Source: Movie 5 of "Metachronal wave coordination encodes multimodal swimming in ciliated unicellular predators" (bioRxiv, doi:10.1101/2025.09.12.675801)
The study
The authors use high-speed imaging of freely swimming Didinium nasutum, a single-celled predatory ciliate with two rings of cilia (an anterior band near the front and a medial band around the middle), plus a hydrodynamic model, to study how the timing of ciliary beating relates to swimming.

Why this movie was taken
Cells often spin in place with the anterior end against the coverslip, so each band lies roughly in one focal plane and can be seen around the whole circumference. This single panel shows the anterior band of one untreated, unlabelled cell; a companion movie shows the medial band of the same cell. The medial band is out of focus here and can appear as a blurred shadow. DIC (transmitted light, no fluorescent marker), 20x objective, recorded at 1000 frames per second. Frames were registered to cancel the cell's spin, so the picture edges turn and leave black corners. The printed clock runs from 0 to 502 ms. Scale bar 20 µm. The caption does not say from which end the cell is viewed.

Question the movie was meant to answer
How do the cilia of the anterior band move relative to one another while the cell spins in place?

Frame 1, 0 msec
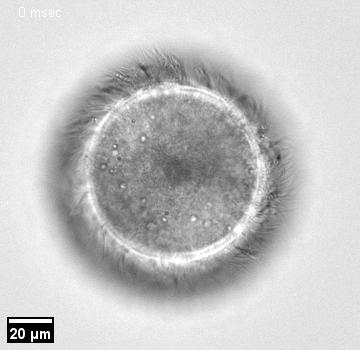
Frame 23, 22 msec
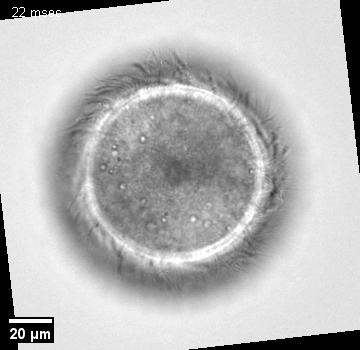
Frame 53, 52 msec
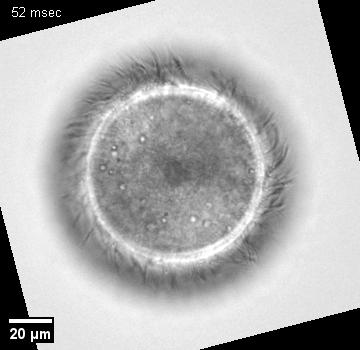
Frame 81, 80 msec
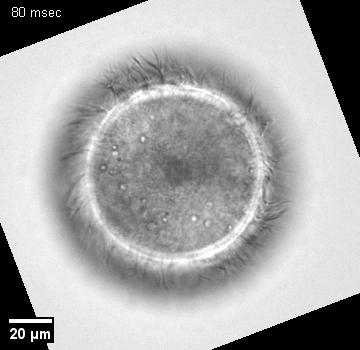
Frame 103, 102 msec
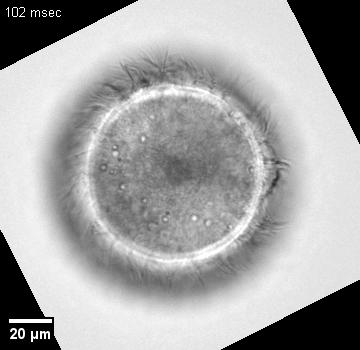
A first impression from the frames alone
One cell runs two regimes: the anterior belt has no belt-wide wave while the medial shadow keeps circling clockwise. Seen: anterior tufts change posture sector by sector over fixed sites, with short shifts in both directions. In the same frames, shadow bands pass clockwise throughout, about every 42 ms. Established: metachronal waves in ciliates are usually attributed to coupling between neighbouring cilia. Inference: coupling strong enough for a wave is present in one belt and absent or disrupted in the other. The anterior belt is nearest the coverslip, so wall contact could be disrupting a wave that exists in free swimming. If it is not, the belts may have different jobs, such as propulsion versus steering, prey sensing or feeding flow.

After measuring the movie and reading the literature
Front cilia lose their wave, middle cilia keep it
In one Didinium cell spinning nose-down on glass, the middle ring of cilia keeps a regular wave circling at 24 cycles per second while the front ring shows no ring-wide wave, exactly as the source paper already reports.

What cannot be tested here comes first. There is one cell, no view of the gap between cilia and glass, no recording across landing, and no tracking of single cilia. The cause of the lost wave, and whether the front cilia lose their beat or only their timing, are therefore open.

Didinium swims with two rings of cilia. The first reader saw, in a cell spinning nose-down on glass, a wave circling in the blurred middle ring and none in the front ring. In 1 of 1 cell this holds. The shadow repeats every 42 ms at 30 of 30 sites and always travels clockwise. Its spectrum has a 23.8 Hz line with a harmonic. Movie 4, the same cell focused on the middle ring, gives 24.1 Hz and 12 crests. The front ring has a falling spectrum without a dominant line, and shifts both ways with a slight clockwise bias. A steady synthetic wave at one tenth of its signal would have been plain.

This is the authors' own result: text, Movie 5 caption and Extended Data Fig. S2B state and plot it. Fig. S2A shows a front-ring wave in free swimming, so the difference is not a fixed property of the belts. They also discuss a division of labour. The reader's broad inference is thus partly supported: coordination is lost in one belt in this state; the wall as cause is a reasonable guess.

I tried to go one step further and ask if single front sites still beat regularly. The answer is mixed. Sums of in-focus medial patches with equal or nearly equal frequencies keep a strong recurrence (0.8 or more), while front sites have a median of 0.25, so regular beating merely out of phase is disfavoured. But 19 of 30 front sites lie slightly above a no-peak null (0.19), at 40-54 ms, partly explained by shadow leakage, and wide frequency spread with jitter would look alike (0.33). None of those sites shows the 26-30 ms period expected from the paper's free-swimming rate. Some tufts hold posture for over 20 ms, which is a few examples chosen by eye.

Cilia of Paramecium and Tetrahymena nearly stop where they touch a wall, which makes contact the leading inferred cause at about 55%. A model in which travelling waves survive close to a wall argues against simple loss of fluid coupling.

Conclusion: real, already published by the source, with a small unresolved question about the state of the individual front cilia.

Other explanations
How the wave is lost:
1. Cilia keep beating but at dispersed, jittery frequencies and phases (close to the paper's 'uncoordinated even though the cilia are beating'), about 50%. For: mixing control (12 sources, 30% spread, jitter) gives 0.33, inside the anterior IQR 0.04-0.35. Against: tufts holding a posture for more than 20 ms (few examples, picked by eye).
2. Sites stall, hook and restart, losing the beat, about 35%. For: held postures; no 26-30 ms rhythm in the 19 sites. Against: weak 40-54 ms recurrence at 19 of 30 sites, not fully shown to be leakage; a slower anterior beat is possible.
3. Same frequency, scrambled phase, about 10%: disfavoured by mixing control.
Why it is lost:
4. Cell-driven change of state without need of contact, about 30%. For: the paper argues for intracellular, locally regulated coupling. Against: no direct evidence.
5. Optical artefact hiding a wave, about 10%. For: part of the rim is poorly focused, strokes are out of plane. Against: focused sectors (210-360 deg) lack it too, while the blurred medial shadow shows it plainly.
6. A fixed difference in coupling between belts: contradicted by the free-swimming anterior wave in Fig. S2A.

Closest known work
Nearest: source preprint 10.1101/2025.09.12.675801 (opened, in passages): same observation, same movie and same cell. Left as new: only a power limit on a hidden anterior wave and a weak-rhythm measurement in one cell.
PMC6284593 (opened in passages): in Paramecium, and citing Ohmura et al. in Tetrahymena, cilia touching a wall almost stop beating. Same: surface contact splits one cell's cilia into two regimes. Differs: no ciliary bands, flow measured rather than phase. Ohmura et al. itself not opened.
PMC7017328 (opened in passages): Stentor oral membranelles carry waves while body cilia beat intermittently; differs in cilia type and cause.
PMC6097603 (opened in passages): model oscillators keep a travelling wave near a wall and lose it farther away, so reduced hydrodynamic coupling near glass is not an obvious cause.
PMC3794946 (abstract only): Tetrahymena trapped at the water-air interface.

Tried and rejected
My first draft said that most anterior sites have no local rhythm. That came out too strong: with high-pass, 19 of 30 sites show a weak recurrence just above the surrogate null. Claim withdrawn and probability lowered.
A check's Movie 4 recurrence at 24 ms was an error: I had derotated the wrong way. Correct spin (+209 deg/s; interior correlation 0.74 against 0.19-0.22 otherwise) gives 39 ms.
Shadow leakage as source of the 24 Hz line in the anterior fringe: likely by period, direction and radial growth, but coherence with the shadow is only 0.12-0.34, so not proved.
Hidden steady 35 Hz ring-wide wave: rejected at 10% of signal RMS; weaker, patchy or fast-changing waves are not excluded. Slight clockwise bias of anterior shifts (57-64%; 75-78% among strong windows) may be leakage or a remnant of the normal wave.
Movie 3 right anterior tuft gave no clear recurrence, so that control is 1 of 2. The surrogate null in a check is rough.

